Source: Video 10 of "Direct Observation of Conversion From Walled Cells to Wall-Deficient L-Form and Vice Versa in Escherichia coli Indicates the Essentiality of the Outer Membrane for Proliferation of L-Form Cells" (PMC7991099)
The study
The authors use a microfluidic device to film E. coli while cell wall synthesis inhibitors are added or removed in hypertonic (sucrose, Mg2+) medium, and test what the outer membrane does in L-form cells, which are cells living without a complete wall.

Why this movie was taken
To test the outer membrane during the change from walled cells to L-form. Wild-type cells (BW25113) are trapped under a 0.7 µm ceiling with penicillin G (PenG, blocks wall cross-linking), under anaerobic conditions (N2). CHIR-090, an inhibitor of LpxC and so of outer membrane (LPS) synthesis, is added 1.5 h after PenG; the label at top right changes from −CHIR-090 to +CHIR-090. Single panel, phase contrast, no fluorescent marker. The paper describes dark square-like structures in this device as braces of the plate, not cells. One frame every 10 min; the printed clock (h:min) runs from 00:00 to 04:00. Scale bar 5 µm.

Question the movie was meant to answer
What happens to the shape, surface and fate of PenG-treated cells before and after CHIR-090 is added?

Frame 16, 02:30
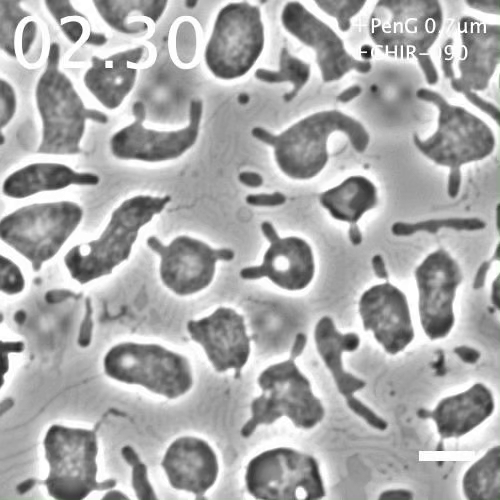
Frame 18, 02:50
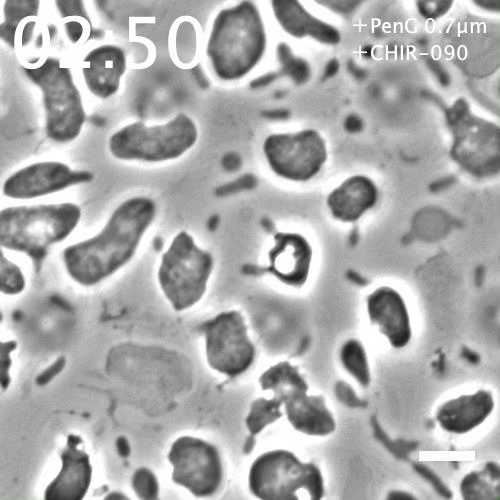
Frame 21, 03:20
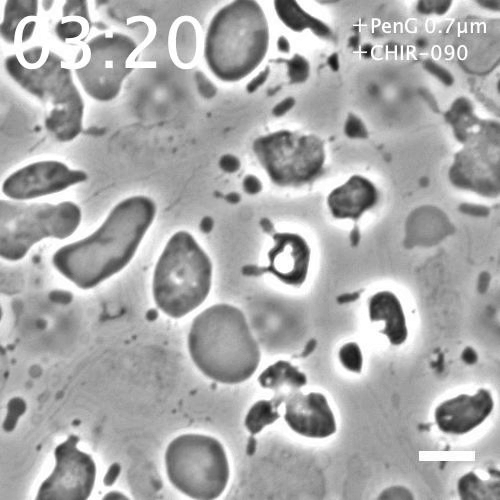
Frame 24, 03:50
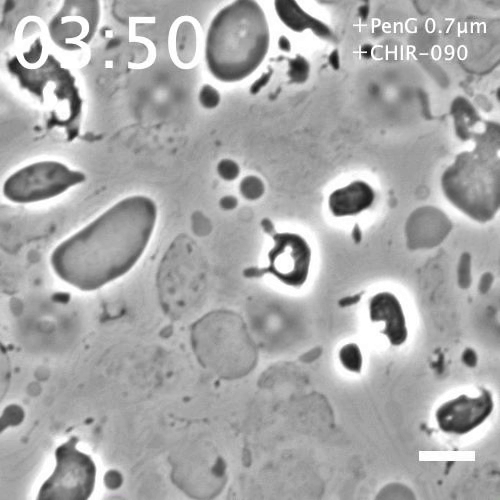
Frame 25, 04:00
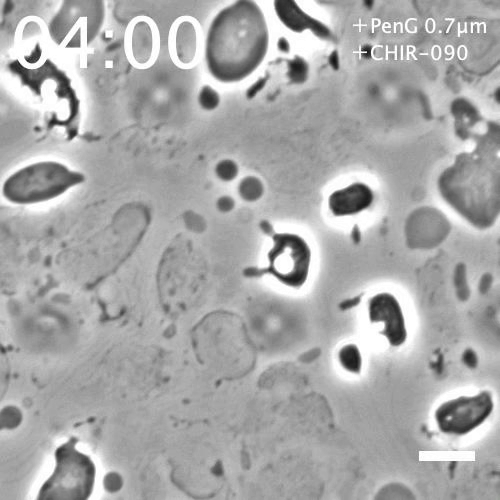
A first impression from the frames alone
A giant internal pale compartment forms, its dark partition retracts, and then the cell bursts. Seen: at 02:50 the body has several pale areas. By 03:10 to 03:20 it has a dark uneven rim, a large pale interior and a dark ridge projecting from the concave side. The ridge shortens by 03:30 and is gone by 03:40, the concavity fills, and the body is a ghost at 04:00. Known: enlarged bacterial spheroplasts can form large vacuoles. Inference: several vacuoles, perhaps internalised periplasm, coalesced into one that pushed cytoplasm to the rim. The ridge and uneven rim are hard to explain by phase shade-off alone. This would be a lysis route distinct from uniform dilution.

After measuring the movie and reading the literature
Dying wall-less cell hollows out, then bursts
One wall-less E. coli cell under an outer-membrane drug turned dark and jagged, then swelled with a pale centre, lost a short dark inward ridge and burst, but phase contrast alone cannot say whether the pale centre was a true vacuole or thinned-out cell contents.

What cannot be tested comes first: there is no cytoplasmic, periplasmic or membrane marker and no z-section, so the nature of the pale space and the role of CHIR-090 stay open.

Seen: the bean-shaped body is a PenG-treated cell that turned jagged and dark at 02:30-02:40 with almost no area change. It then swelled from 30.6 to 45.1 um2 between 02:50 and 03:50 and was a ghost at 04:00. Separate pale areas joined into one. A dark ridge on the concave side shortened from about 1.9 um at 03:10 to 1.1 um at 03:20 and was below my detection cut at 03:30. Drift and splicing are excluded. The observation is confirmed, in 1 of 4 swelling bodies measured.

Brightness does not make the pale interior a vacuole: a smooth neighbour and a cell at 02:00 also have cores close to background, as shade-off in wide flat cells would give. The rim has constant width and its area grows with perimeter, like an optical edge. The ridge is different. A uniform-body model that fits the swollen smooth neighbour (R2 about 0.9) leaves it as a strong dark residual, so there was internal or thickness structure at 03:10-03:20. By 03:40 a uniform body fits the bean nearly as well.

Neighbours are mixed evidence. Smooth and bottom bodies also swelled, cleared and became ghosts. The bottom one left a compact dark lump, but the bean did not, so lumps appear in 1 of 3 ghosts. Clear shrinkage before swelling was measured in 1 of 3. One Video 9 body under CHIR-090 went dark, swelled 1.8-fold in ten minutes, evened out and collapsed. Swelling and dilution with dense remnants is narrowly ahead (about 45%, inferred). Vacuole or periplasm coalescence has about 35%: the bean's brightest level was at plateau from 02:50 while the pale area grew, unlike the two neighbours, and one Video 5 cell without CHIR encloses a periplasm-like space. A surface fold with shade-off has about 20%.

The source reports ears coming off, threads and lysis; Fig 5D shows this body at 03:00 and 04:00 only. The nearest paper opened, PMC7264237, already shows expanding vacuoles in enlarged penicillin-treated cells. What is left is one retracting partition in one cell, not found in the passages I read and in 0 of 5 other movies sampled. A distinct lysis route is not established. Decisive test: cytoplasmic GFP with periplasmic mCherry; GFP filling the pale lumen would rule out the vacuole.

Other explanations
1. Coalescing vacuoles or internalised periplasm (about 35%). For: two pale areas joined across a shortening dark bridge; p95 plateau in the bean (1 of 3 bodies compared); ridge not predicted by optics; 1 cell in Video 5 encloses a periplasm-like space; vacuoles are known in enlarged spheroplasts. Against: no lumen membrane resolved; no vacuole remnant after the burst; no engulfment seen in this body; pale does not mean medium-filled, since a smooth body reaches 0.94-1.00 of background and a 3397 px cell at 02:00 reaches 0.957.
2. Phase shade-off plus a surface fold (about 20%). For: rim thickness constant at 10.8-11.4 px from 03:00 to 03:50, with perimeter +9% and apparent rim area +11%; the ridge sits at the concavity and goes as it fills; late frames fit a uniform body. Against: a uniform flat body does not predict the ridge, and the 02:50 patches fit poorly (R2 0.63). A fold was not tested; it needs z-sections.
3. Focus, drift, splice: drift and splice rejected; focus change was not measured separately, but a whole-field shift would not make a ridge in one body.

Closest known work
PMC7264237 (opened) is nearest: penicillin-treated enlarged Enterococcus faecalis protoplasts and Lelliottia amnigena spheroplasts form vacuoles; the E. faecalis vacuole presses the plasma membrane until the cell loses its spherical shape; it cites vacuoles in enlarged E. coli spheroplasts. Same: growing internal pale compartment, enlarged cells that collapse. Differs: hours to days, vacuoles shown by membrane dye, no CHIR-090. What is left as new: only the sequence in one E. coli cell under CHIR-090, a dark partition shortening within about 20-30 min before the burst.
PMC9500057 (opened, keyword passages): Kitasatospora L-forms internalise medium in vesicles that may disintegrate. Same: internal vesicles in wall-less cells. Differs: species, live uptake rather than lysis.
PMC8372035 (opened, keyword passages): bulging, swelling and explosive lysis of E. coli under beta-lactams. Same: swelling before lysis. Differs: timescale of minutes, bulges from walled cells, no internal compartment in those passages.
PMC7991099: source. Abstracts only: PMC7590531, PMC7582836, PMC6463199, PMC5123018.

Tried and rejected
Rim area as evidence of conserved cytoplasm: apparent rim area 2205 to 2451 px, +11%, but perimeter +9%, so a constant-width optical edge gives the same. Core brightness equal to background as proof of a fluid lumen: smooth bodies do it too. Angular stability of rim thickness (0.6-0.9): the smooth neighbour is as stable (0.76-0.91, frames 20-23). Falling integrated darkness (222k to 146k, 02:40-03:50) as mass loss: phase contrast is not linear in mass at this size. Shrinkage before swelling as a general step: not supported, clear in 1 of 3 bodies. A distinct lysis route: not supported, the ridge was seen in 1 of 4 bodies. The optical model is a crude linear filter fitted per frame; it also fits the smooth cell poorly before swelling (R2 0.48 at frame 18), so only later frames are compared.

